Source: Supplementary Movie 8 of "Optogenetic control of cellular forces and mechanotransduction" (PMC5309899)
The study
The authors build light-controlled tools in MDCK epithelial cells. Blue light makes CRY2 bind CIBN, so a RhoA-activating domain (ARHGEF11 DHPH) fused to CRY2-mCherry (optoGEF-RhoA) can be sent to a chosen place in the cell. They then study cell mechanics.

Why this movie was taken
To test local recruitment of optoGEF-RhoA to the plasma membrane at tissue scale. MDCK cells stably express CIBN-GFP-CAAX (membrane anchor), optoGEF-RhoA and myr-iRFP on 12 kPa collagen-I-coated polyacrylamide gel. Only myr-iRFP (grey, cell membranes) is shown. The caption calls the monolayer confluent; the dark areas are not explained. Left: images. Right: same field with red arrows, membrane velocity from particle imaging velocimetry (computed every 40 s). The blue dashed rectangle is the area lit from t = 0, one pulse every 20 s for 5 min. Printed clocks run from -100 to 280 s (left) and -80 to 300 s (right). White bar 20 µm; red bar 10 µm/min.

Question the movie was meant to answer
Do cell membranes inside and outside the lit area move, and if so when, where and in which direction?

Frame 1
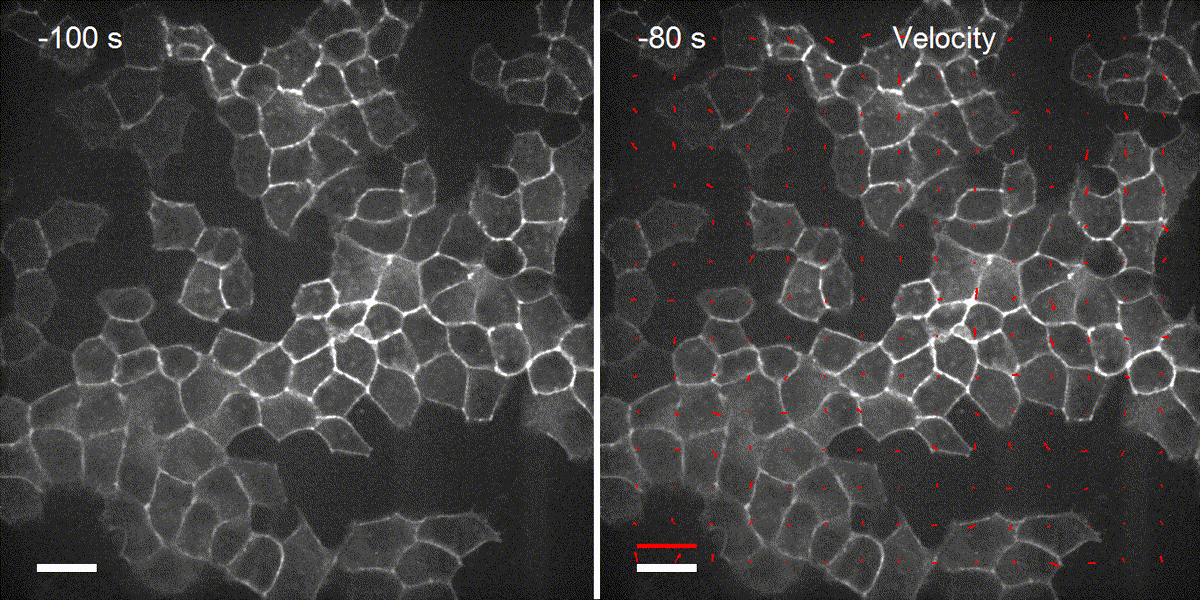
These MDCK epithelial cells hold one another through cadherin junctions and grip the soft collagen-coated gel through integrins. In such sheets, cortical actomyosin pulls on the junctions, and neighbours and substrate pull back, so shape reflects a balance of forces. RhoA sets much of that pull: its GTP-bound form activates ROCK, which raises myosin II activity, and formins, which build actin. Here CIBN sits on the plasma membrane, while optoGEF-RhoA should be mostly cytosolic until blue light makes CRY2 bind CIBN and brings the GEF domain to RhoA at the membrane. The experiment asks whether activating RhoA in one patch moves membranes there, and whether junctions pass the pull to unlit cells.

Before illumination, the tissue looks close to mechanical balance. Myr-iRFP outlines polygonal cells with mostly straight contacts meeting at vertices, and the velocity arrows are short, far below 10 µm/min, with no shared direction. Similar arrows occur over the dark areas, where there is little membrane signal to track, so many probably reflect measurement noise; a few longer ones near the bright central junctions may be local jostling. The dark areas could be cells with little or no myr-iRFP, fitting the stated confluence, but this marker cannot exclude real gaps. It also cannot show RhoA or myosin activity, only the resulting movement.

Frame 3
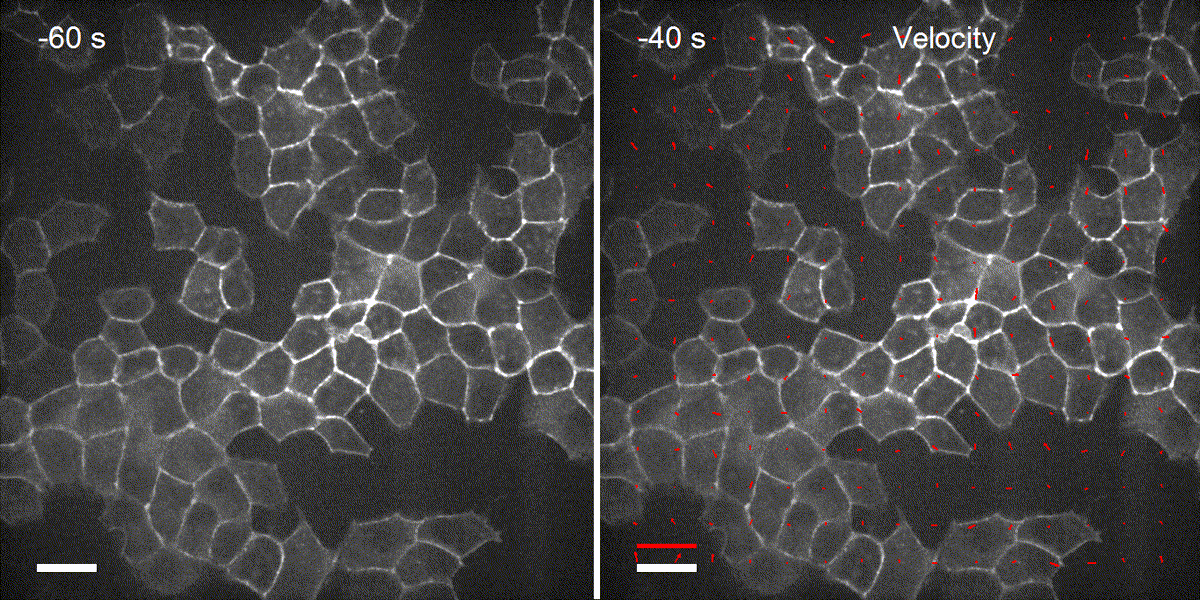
The monolayer keeps its resting force balance. Over these 40 s the myr-iRFP-marked cells hold the same neighbours, vertices and contact lengths, and neither the tissue interior nor the borders with dark areas shift in a shared direction. Contractility need not be low for this: tensed junctions stay still when neighbours and substrate pull back equally. Far-red imaging of iRFP should not excite CRY2, which absorbs blue light, so most optoGEF-RhoA is probably still cytosolic. The stillness fits that, though it cannot rule out some dark RhoA activation that the cells have already balanced. The small rounded membrane bodies beside the bright central junctions change too little to call remodelling.

The arrows look the same as before, even over dark areas where noise should vary, so this is probably the earlier field shown again. The steady membrane outlines are the better evidence for a quiet baseline.

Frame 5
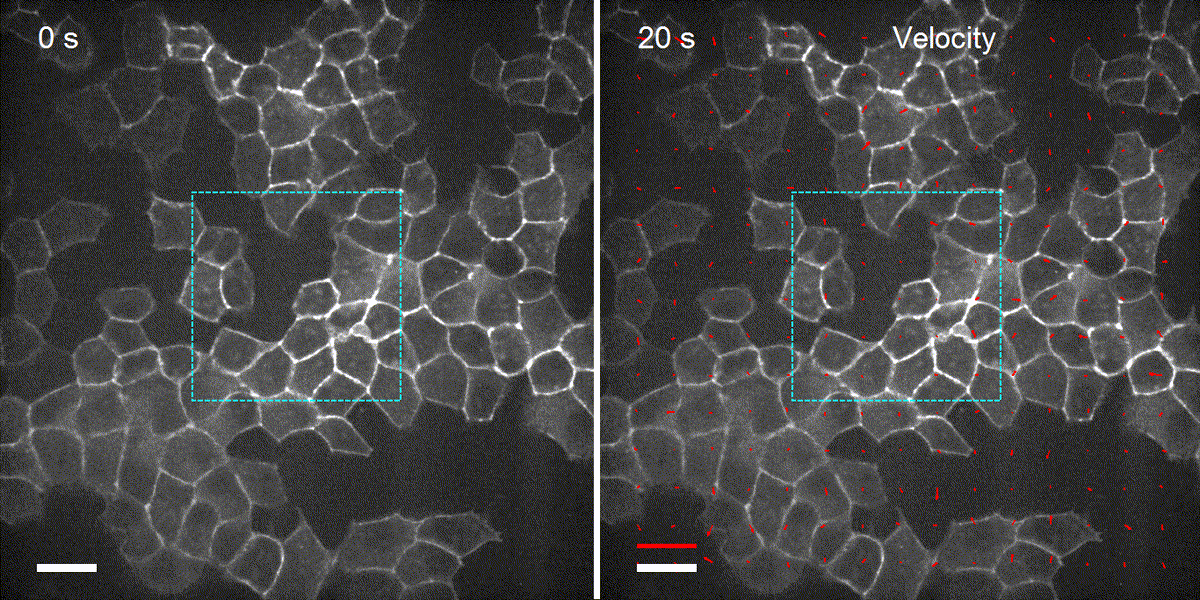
The lit cells are only now receiving their first blue pulse, and the sheet has not yet answered with movement. In a companion movie of the same optoGEF-RhoA and CIBN-GFP-CAAX (Supplementary Movie 1), the protein lines the membranes of lit cells by 10 s, so it is probably starting to reach the membrane here. RhoA must still be loaded with GTP, and ROCK and formins must then change myosin and actin before the extra pull outweighs resistance from neighbours and gel. Some mechanical delay is therefore expected, though neither recruitment nor RhoA activity is visible.

The myr-iRFP-marked junctions and vertices keep their places inside and outside the patch. The recomputed velocity arrows are short and uncoordinated, and differ even over dark areas, which supports reading most of them as noise. This map is stamped 20 s but drawn over the 0 s image, and it probably compares images up to that time; its quiet therefore says little about the first seconds of light.

The lit patch cuts across joined cells along its edges. It also includes a cluster of three marked cells, bordered mostly by dark space but joined through its uppermost cell to one more marked cell that straddles the patch corner.

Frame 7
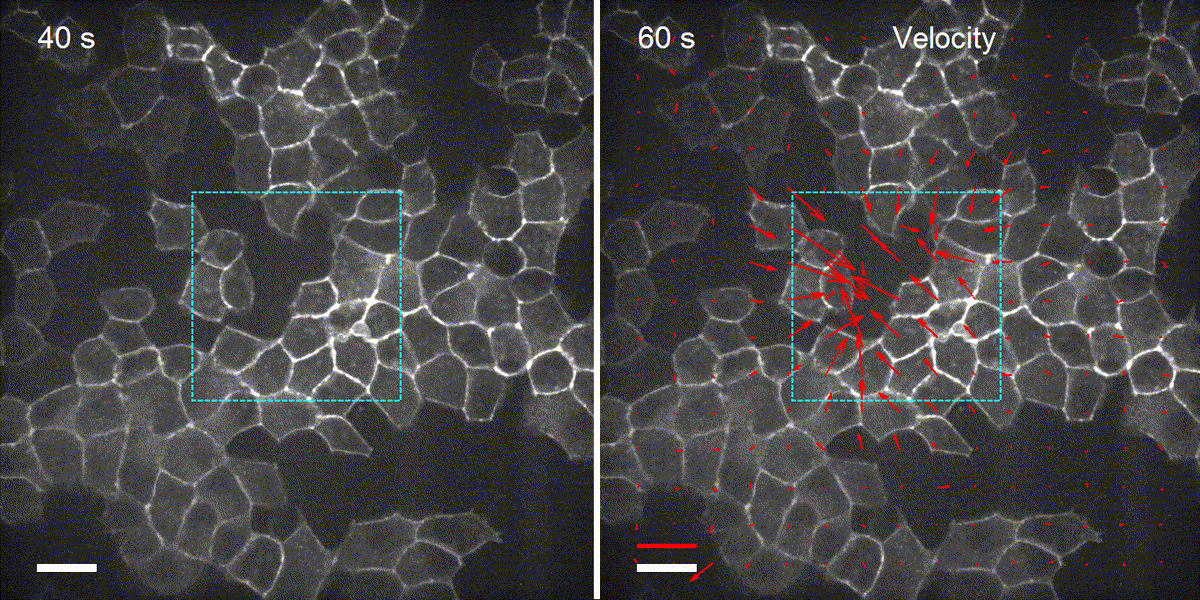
The lit patch has begun to contract, pulling nearby tissue inward. Marked membranes already shift slightly by 20 s, when the region has lost about 0.6% of its area, and by 40 s the loss is about 1.7%. The velocity arrows turn long and convergent, and the membranes move the way they point, but the printed red bar overstates the speed roughly six- to elevenfold: most lit membranes have moved about 0.3 µm, and the fastest vertex, inside the small cluster, about 1 µm, or 1.5 µm/min. Such a short lag fits RhoA activation followed by ROCK-driven myosin pull, though neither is labelled here.

The small cluster and the joined cells opposite approach one another. The cluster's uppermost cell rounds up, and its straight contact with the marked cell at the patch corner starts to bow out into that cell. Neighbours are otherwise kept.

Unlit cells just outside are drawn in by roughly 0.15 to 0.35 µm on three sides, fading within about a cell, but hardly at all on the side of the large joined sheet. Junctions, a dragged gel, or stray light and protein spreading within cells cut by the border could carry this pull; unlit neighbours may also contract actively, as in MDCK doublets (PMC10511242).

The flow converges in dark space beside the cluster, where arrows have little membrane signal to track and may be unreliable.

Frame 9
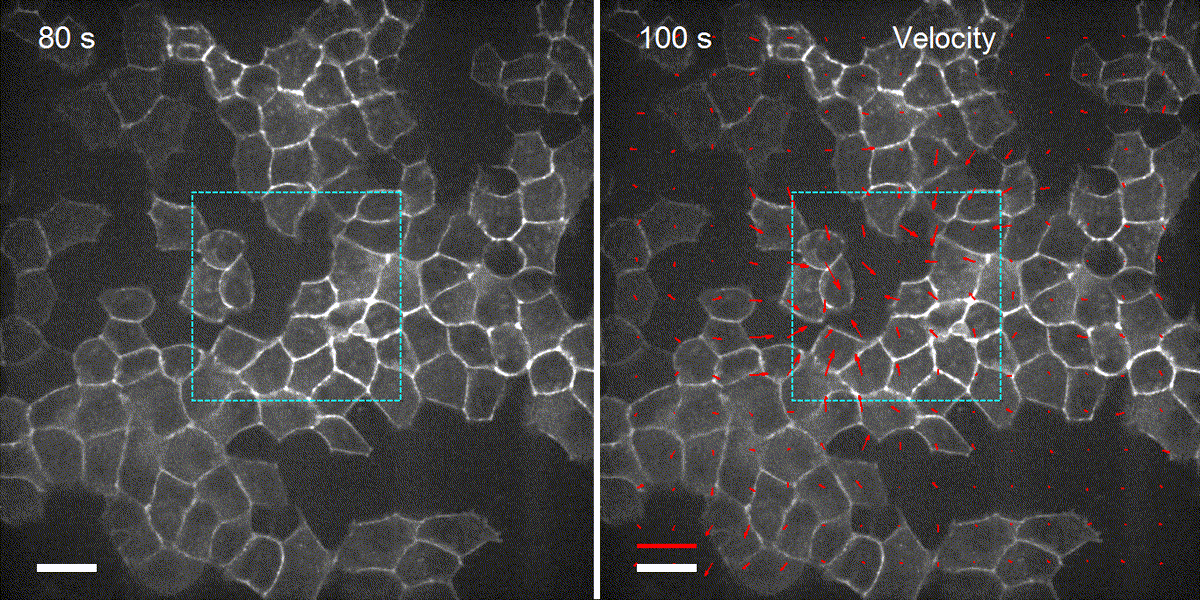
The lit tissue is still contracting, but more slowly: it loses about another 0.8% of its area between 40 and 80 s, half as much as in the first 40 s. The arrows shorten to about half, and even the faster membranes now move only 0.5 to 0.9 µm/min. Blue pulses continue, so loss of the signal is unlikely to explain this. More probably, the fast step came as new myosin pull broke the resting balance, and stretched neighbours, gel adhesions and the shortened cells' own resistance now offset much of it. Recruitment nearing a plateau could contribute, since it peaks about 30 to 50 s after light in the companion recruitment movie; RhoA being switched off by its GAPs could too. No recoil appears, which argues that the tension is being held.

In the small lit cluster, the upper and right-hand cells now have smooth, rounded outlines, as expected when cortical tension rises and few marked neighbours hold their edges out. Where the upper cell meets the marked cell at the patch corner, the bowed contact has become a broad bright crescent, so the two cells probably overlap or press together there. The joined cells keep their contacts. Unlit cells below, above and on the cluster side still creep toward the patch.

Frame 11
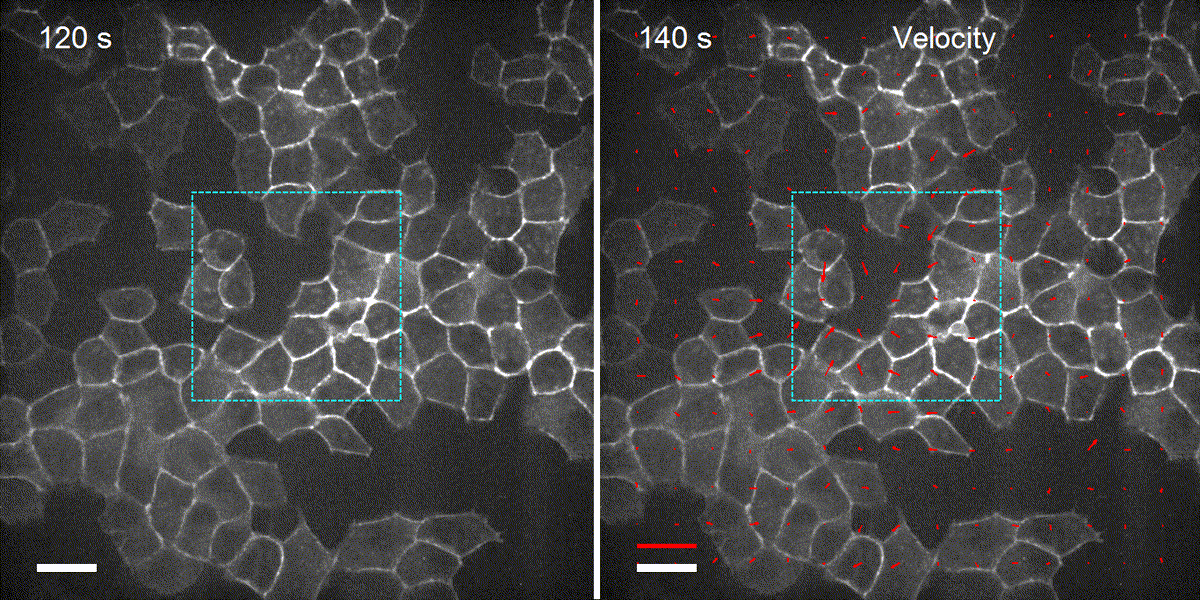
The lit tissue is still shortening a little, but is slowing toward a new force balance. Its area is now about 3.3% below the value at first light, with most of the loss already made by 60 s, and even the faster membranes move only 0.2 to 0.3 µm in 40 s. Blue pulses continue and nothing reverses, so the contractile pull is probably being maintained while gel and neighbours increasingly resist it.

Motion remains inward, with the joined cells creeping toward the small cluster. The joined cells that face the dark space change shape as they are pulled: edges that were straight or slightly convex now curve into the cell. Line tension along a free edge would do this, and so would an unmarked neighbour bulging in.

Outside the patch, cells below, above and on the cluster side have each been drawn in by about 0.35 to 0.5 µm beside the border, but those on the side of the large joined sheet by only about 0.1 µm. The reach is thus uneven, perhaps because that sheet is better anchored or pulls back harder.

The dark space again shows convergent arrows in a newly computed field. Unmarked cells could move there, although smoothing from marked neighbours could also produce this.

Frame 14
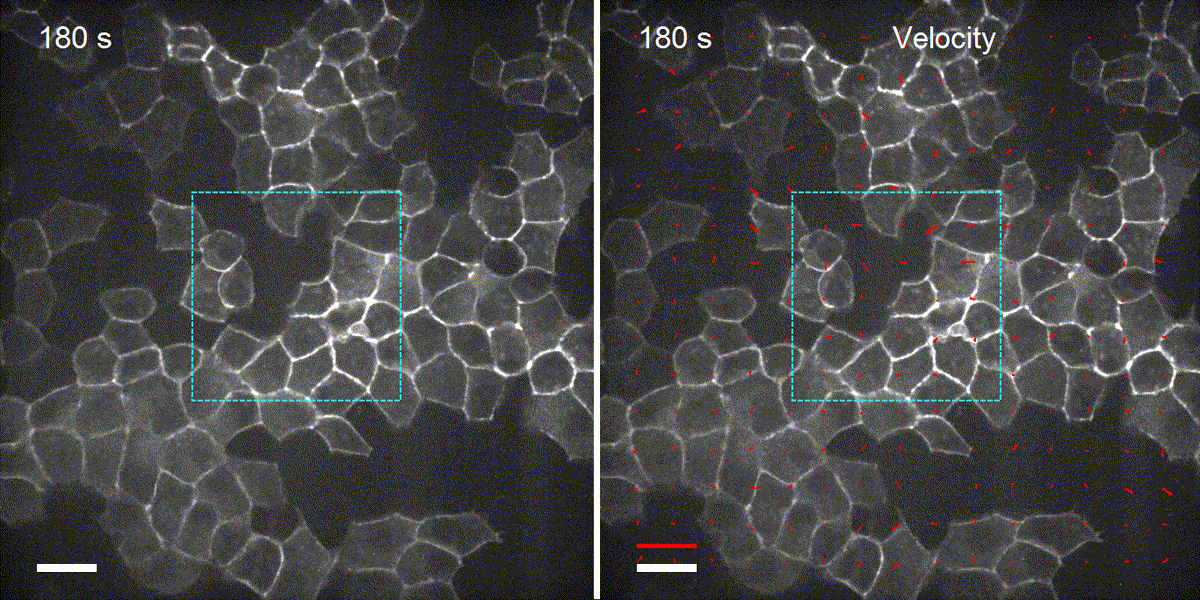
The lit tissue has reached a new, contracted force balance. Marked membranes inside the patch move no more between 140 and 180 s than they did before the light, and area stays about 3.5% below its value at first light. Pulses continue and the myr-iRFP-marked contacts do not spring back, so raised RhoA-driven tension is probably still held, now matched by gel and stretched neighbours. Falling RhoA activity cannot be excluded, but a large loss of tension should let the tissue relax outward.

A few arrows along the upper side still point inward, at the cell straddling the upper corner beside the cluster and at the opposite upper corner. The membranes just outside the upper border move less than 0.1 µm in 40 s, within the scatter of distant cells, so any residual pull there is weak.

The cluster's rounded upper cell keeps the small bulge on its outer side. This is the contact with the marked corner cell that bowed out as contraction began, not a free edge that has just swollen, so rounding of the more tense cell against its neighbour, with some overlap, explains it better than a bleb.

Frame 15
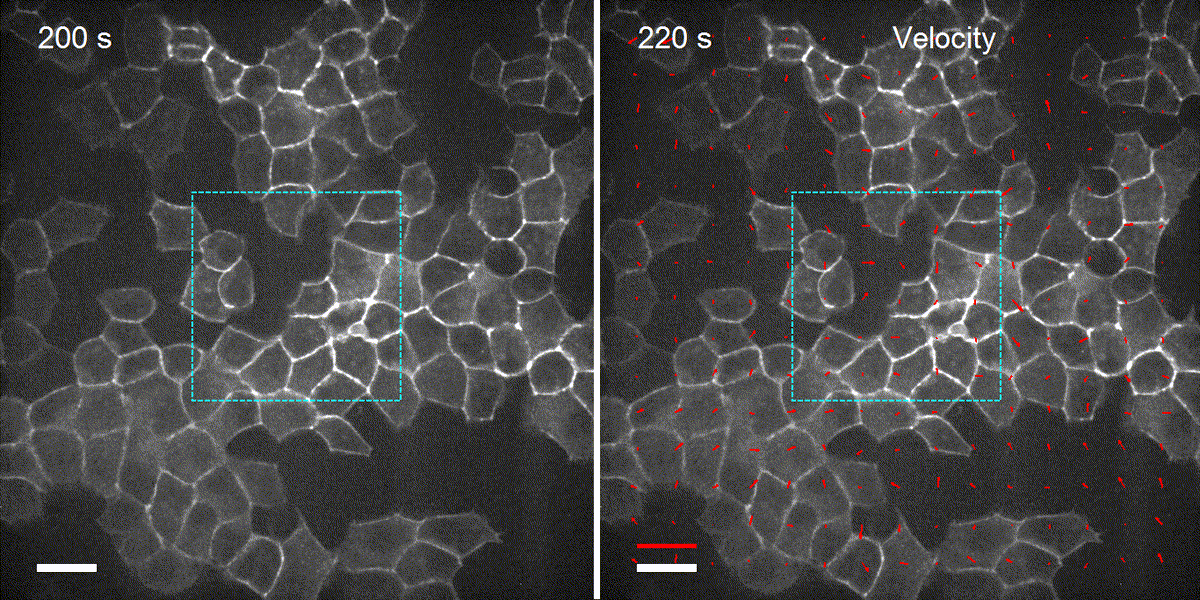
The lit tissue is holding its contracted shape, with no measurable net movement left. The myr-iRFP-marked contacts and vertices stay within about 0.1 to 0.2 µm of their positions 40 s earlier, and area remains 3.5 to 4% below its value at first light. A few arrows just outside the lit border on the joined-cell side point away from the patch, but distant cells also shift by just under 0.1 µm between these images and arrows of similar length cover distant dark areas, so this is not convincing relaxation. Along the upper border, some arrows still point inward, equally weakly. With pulses continuing, sustained RhoA-driven tension balanced by gel and neighbours remains the likeliest explanation, although slow adhesion or actin remodelling could also help hold the shape.

The rounded upper cell of the small cluster still overlaps or presses on the corner cell, but the contact has changed from a rounded bulge to a more angular corner. The junction between these two cells is therefore still adjusting by a fraction of a micrometre while the tissue around it is still. A shift in overlap or focus could look the same.

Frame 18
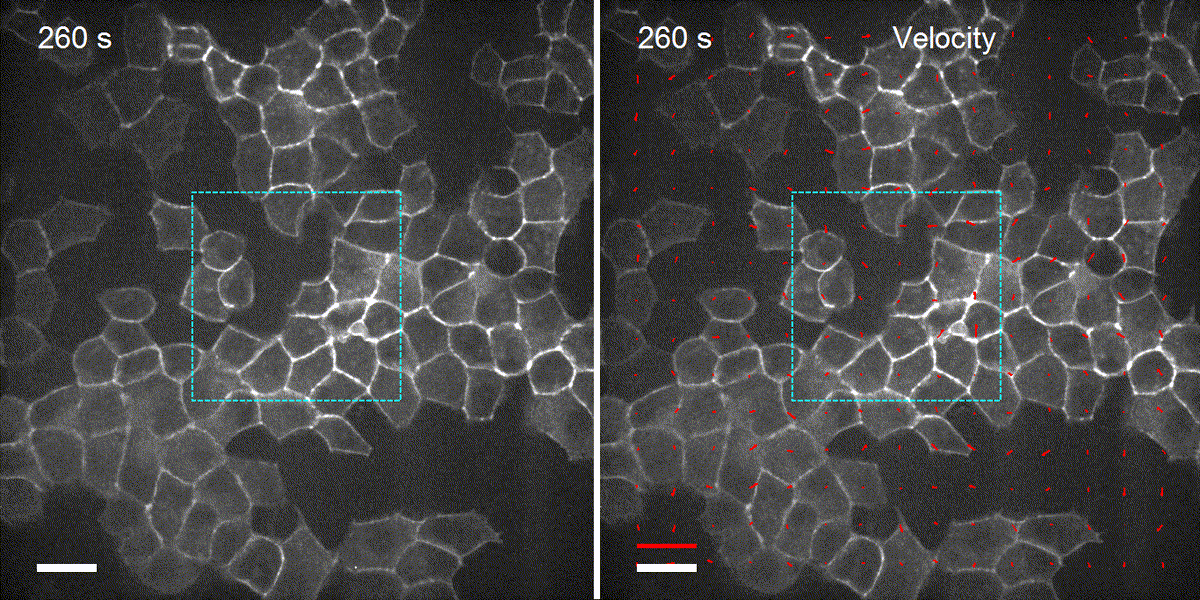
The lit tissue keeps its contracted shape while blue pulses continue, so the new force balance has now lasted well over a minute. Myr-iRFP-marked contacts and vertices stay in place on both sides of the lit border, moving 0.1 µm or less per 40 s in most places, as before the light. The few outward arrows just beyond the border have nearly vanished in the new field, which weakens the case for relaxation. Sustained RhoA-driven tension, opposed by gel and neighbours, still fits best, but stillness alone cannot distinguish this from lower RhoA activity with a shape fixed by remodelled actin.

A few longer arrows appear beside the small rounded bodies among the bright central junctions. The bodies shift by no more than about 0.2 µm and the surrounding vertices hardly move, so this is probably local membrane change or tracking error, not renewed contraction. The small cluster's upper cell remains rounded, with its contacts to the cells below still curved and its angular contact with the corner cell unchanged, consistent with cortical tension still being high.

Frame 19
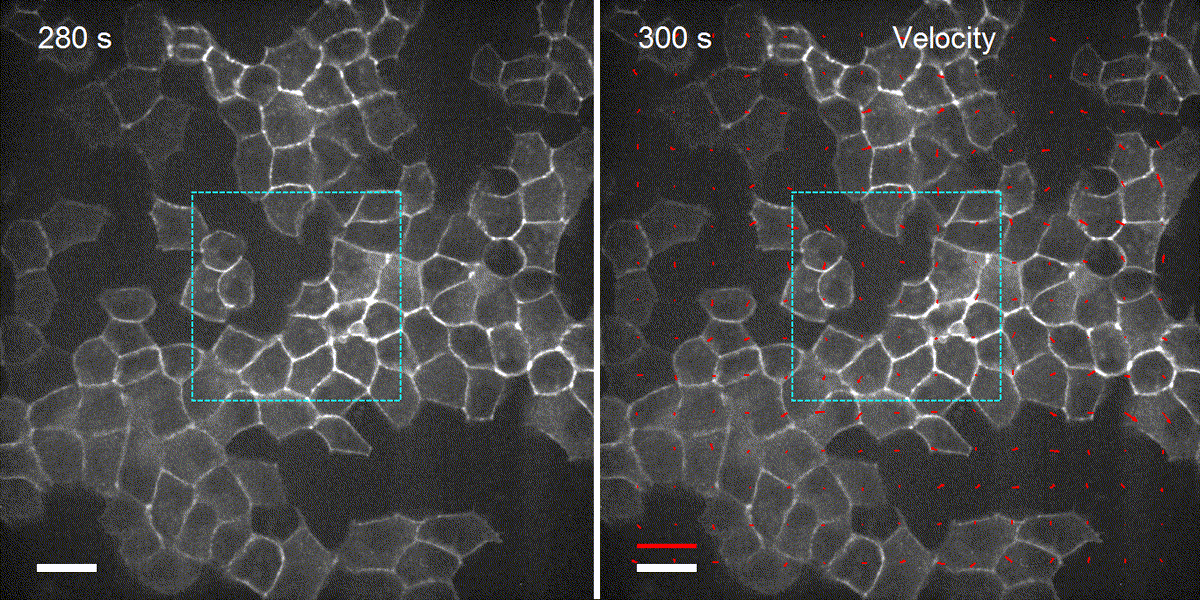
The lit tissue ends the movie still contracted and almost motionless, so the balance between RhoA-driven pull and resistance from gel and neighbours has held through nearly the full five minutes of pulses. Myr-iRFP-marked contacts and vertices keep their places on both sides of the border, and the lit region remains about 3.5% smaller than at first light. The small cluster's upper and right-hand cells remain rounded, and the upper cell still meets the corner cell along a bright, angular contact.

The longer arrows beside the small rounded bodies have shrunk while the bodies look the same, which favours tracking error over membrane remodelling there. The longest arrows now lie over a cell at the sheet's far edge, several cells from the patch, and probably reflect noise or local motion.

Over the movie, the response was thus a small inward step, mostly complete by about 60 s, a slower creep until about 120 to 140 s, then a hold. Because recording stops as illumination ends, it cannot show whether the tissue relaxes once optoGEF-RhoA leaves the membrane.

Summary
In these MDCK cells, actomyosin pulls on cadherin junctions, while neighbours and the gel resist. Blue light should bind optoGEF-RhoA to CIBN at the membrane, where RhoA activation raises myosin pull through ROCK and builds actin through formins; myr-iRFP reports only the resulting movement. From -100 to 0 s the sheet was balanced, with outlines steady and velocity arrows short and unaligned. By 20 s the lit tissue had begun to contract, losing about 0.6% of its area, then 1.7% by 40 s, 2.5% by 60 s and 3.3% by 120 s. It then stayed 3.5 to 4% smaller, without recoil, until the end. Most lit membranes moved about 0.3 µm by 40 s and 0.5 µm in all, the fastest 1 to 1.5 µm. Two of the three small-cluster cells rounded, whereas joined cells kept their contacts and curved inward along edges facing dark space. Probably sustained tension was matched by gel and neighbours, though lower RhoA activity with remodelled actin also fits.

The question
Yes, membranes move inside and outside the lit area. Movement is detectable in the 20 s image, is fastest in the first minute (about 1 µm/min for the faster membranes), weakens at 60 to 120 s and stops by about 140 to 180 s. Inside, joined cells and the small cluster converge, roughly toward the dark space beside the cluster. Outside, cells below, above and on the cluster side move 0.5 to 0.6 µm toward the patch beside the border, with displacement fading over one or two cells; the large joined sheet moves only about 0.1 µm. The arrows give direction well, but read against the printed red bar they overstate membrane speed roughly six- to elevenfold. Arrows over dark areas are uncertain, there is no unlit or recruitment-dead control in this movie, and relaxation after illumination is not recorded.

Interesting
First, the cluster's upper cell rounds up, and its contacts with the cells below change from nearly straight to curved, bulging into them. It may have higher pressure or cortical tension, or weaker adhesion, than equally lit neighbours. The shape change is clear, its cause uncertain; laser ablation, together with recruitment and focal adhesion imaging, could test it.

Second, the same cell's contact with the marked cell straddling the patch corner bows outward by 40 s, becomes a bright crescent with a small bulge by 60 to 80 s, turns angular by 200 s and persists. This looks more like two cells pressing or overlapping than a bleb, with moderate confidence. Faster three-dimensional imaging with an actin marker, with and without a ROCK inhibitor, would tell.

Third, arrows converge over dark space in successive fields, and joined-cell edges facing it curve inward. Unmarked cells may carry force between the cluster and sheet, but smoothing from marked neighbours and line tension along free edges are possible, so confidence is low. A second membrane dye, traction force microscopy and velocity maps masked to marked cells would separate these.

